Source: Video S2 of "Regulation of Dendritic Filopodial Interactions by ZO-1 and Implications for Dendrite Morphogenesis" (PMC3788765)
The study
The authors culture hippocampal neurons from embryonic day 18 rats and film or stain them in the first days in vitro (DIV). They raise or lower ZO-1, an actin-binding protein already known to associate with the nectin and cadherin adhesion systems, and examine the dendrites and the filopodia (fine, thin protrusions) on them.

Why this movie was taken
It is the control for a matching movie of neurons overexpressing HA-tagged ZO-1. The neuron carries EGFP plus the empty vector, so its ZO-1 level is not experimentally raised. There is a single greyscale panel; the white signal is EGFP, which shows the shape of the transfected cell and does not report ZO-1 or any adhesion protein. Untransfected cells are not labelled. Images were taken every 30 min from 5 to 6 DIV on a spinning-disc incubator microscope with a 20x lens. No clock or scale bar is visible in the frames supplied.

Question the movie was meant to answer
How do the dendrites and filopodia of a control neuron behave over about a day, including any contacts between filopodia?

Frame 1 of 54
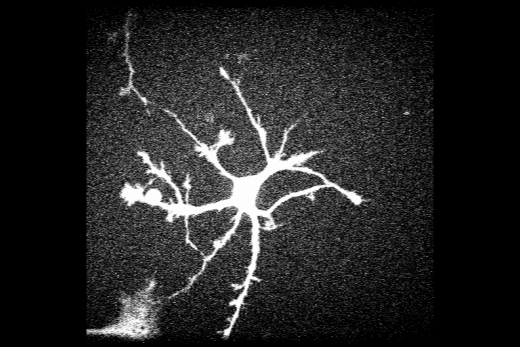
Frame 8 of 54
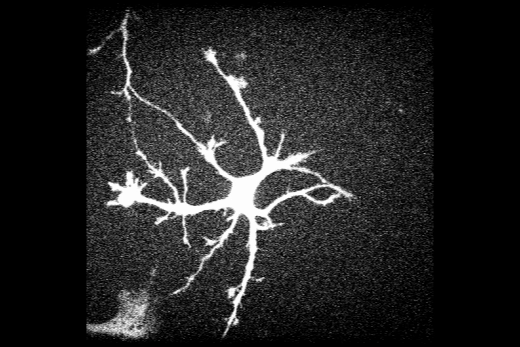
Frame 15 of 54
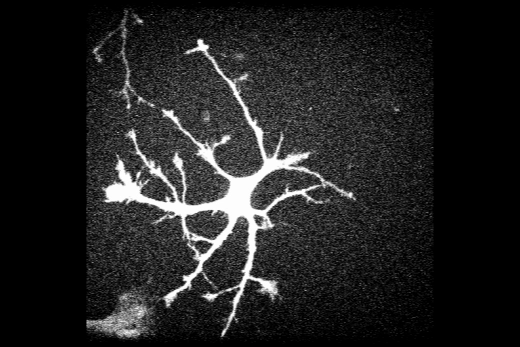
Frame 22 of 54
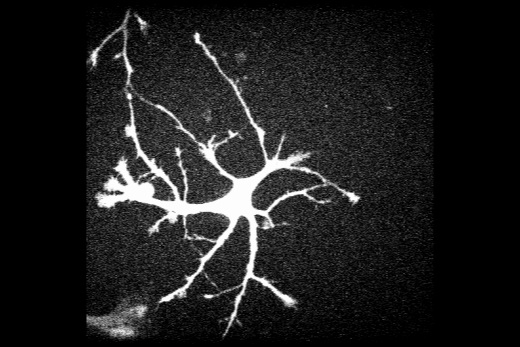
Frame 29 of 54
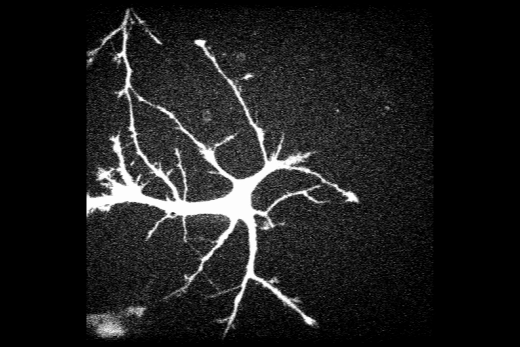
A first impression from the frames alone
The 'probable axon' may be two processes meeting, including an EGFP-positive one entering from outside the field. In frames 1 to 4 the dim distal piece is separated from the brighter soma-side piece by a gap or bare thread, and it carries a downward tuft resembling a growth cone at its lower end. A soma-side swelling bridges the gap at frame 5. The distal shaft and two long branches converge at the field edge, and both branches diverge back into the field, as expected of forward branches on an incoming process. Later corner sprouts also point away from that edge, and fronts travel toward this soma (33 to 36, 52 to 54). If the distal piece belongs to another neuron, those fronts would be ordinary outward growth, and some contacts read as self-contacts would be between cells. This revises my axon label and is inference: a thinly filled axon with recurrent branches remains possible, and no second soma is visible.

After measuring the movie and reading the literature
The cell's "axon" is probably two neurons meeting
In one control movie, the long upper-left process that looks like the filmed neuron's axon is most likely that cell's thin process meeting a branched process growing in from a second labelled neuron outside the picture.

The deciding tests, a wider field or bleaching across the corner, cannot be run on this file, so a second neuron remains an inference. On present evidence the first reader's suggestion is probably right for this one process, although the 'gap' was overstated.

At the start a dim process hangs from the top edge and ends at a corner in a growth-cone-like tuft, while a brighter process rises from the filmed soma; a weak stretch lies between. It is a thin thread: its weakest signal in frames 1-4 is 39-45, against at most 29-32 in empty areas. A soma-side swelling fills it in frame 5, and opposed ends return in frames 15 and 19-20. The dip is unusual (27 of 31 frames), but a process in Video S5 dips too (10 of 39).

The best measurement is taper. Neurites normally dim away from their soma. In late frames this process brightens with distance in 19 of 23, whereas five other processes never do so (0 of 218 frames). In the first 31 frames the reversal is absent (1 of 31), which speaks against a simple two-cell picture, or reflects an incoming process that was still thin. Six of seven branches point away from the edge, and one is sideways. A bright front moves from corner to soma in frames 31-34 and 52-54, and in the first case continues down a new side branch, but it also retreats in frames 43-46. Waves in young neurons usually run from soma to tip (PMC4805541). Co-fluctuation of the two sides proved uninformative, because known single processes overlap with it.

The source paper holds the most helpful picture. Figure 3Ba is this field; its 32 h panel shows the bright incoming process bending down and ending short of the filmed cell's own process. The passages read do not comment on it. Foreign labelled processes reach the filmed cell in two of four other movies, clearly in S1 and probably in S4.

Seen: opposed ends, late reversed taper, inward branches and two inward advances. Untested: a second soma, membrane separation, and whether either part is axon or dendrite.

I put two cells at about 0.85 and one axon with a thread-like stretch at about 0.12. If right, contacts with this arbor, such as the upper dendrite's tip touching it at frame 48, are between cells. The paper's close-up contact joins two processes of the filmed soma and is unaffected. This is an ordinary event in these cultures and matters mainly for labelling this movie.

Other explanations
1. One axon of the filmed cell with a very thin stretch and recurrent branches, about 0.12. For: thread above background; early taper not reversed; swellings move outward from the soma early; S5 upper dips in 10/39. Against: late reversed taper, 6 of 7 inward branches, inward fronts, separate ends in Fig 3Ba at 32 h.
2. Display, focus or illumination artefact, about 0.01. For: saturation, background falls 26 to 15. Against: two other processes in the same movie show 0/69 dips below 0.5 and 0/108 reversed tapers; the brightening is in the darker corner.
3. A second process of the same cell looping outside the field and back, about 0.02. No direct evidence; cannot be excluded without a wider field.

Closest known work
Nearest: PMC3788765 (opened), same movie and field, shows the incoming process in Fig 3Ba without comment; its Video S1 shows several labelled neurons in contact. What is left as new is only the identification that this movie's apparent axon is probably two processes.
PMC4805541 (opened, passages): waves nearly exclusively anterograde in 1 DIV neurons; used to read direction; it has no two-cell meeting in the passages read.
PMC5741660 (opened, passages): waves go from neurite base to tip; same use.
PMC5478281 (search result only): axons of olfactory neurons zipper along each other; similar process-on-process behaviour, different cells.

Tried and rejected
Covariation across the corner as a test of one versus two cells: suspect -0.06 raw and 0.27 frame-to-frame; five single-process controls gave raw -0.15 to 0.61 and frame-to-frame -0.03 to 0.50, so the test does not discriminate and the low correlation in a check is dropped as evidence.
Empty gap: rejected. Dip as stand-alone proof: rejected because S5 upper dips in 10/39. First S4/S5 control paths misplaced, redone. Threshold widths are confounded by brightness. S4 path through the incoming and filmed-cell processes dips in 56/58 frames, but that path was drawn after the two-cell reading and is not independent. Searches found no paper on this case.

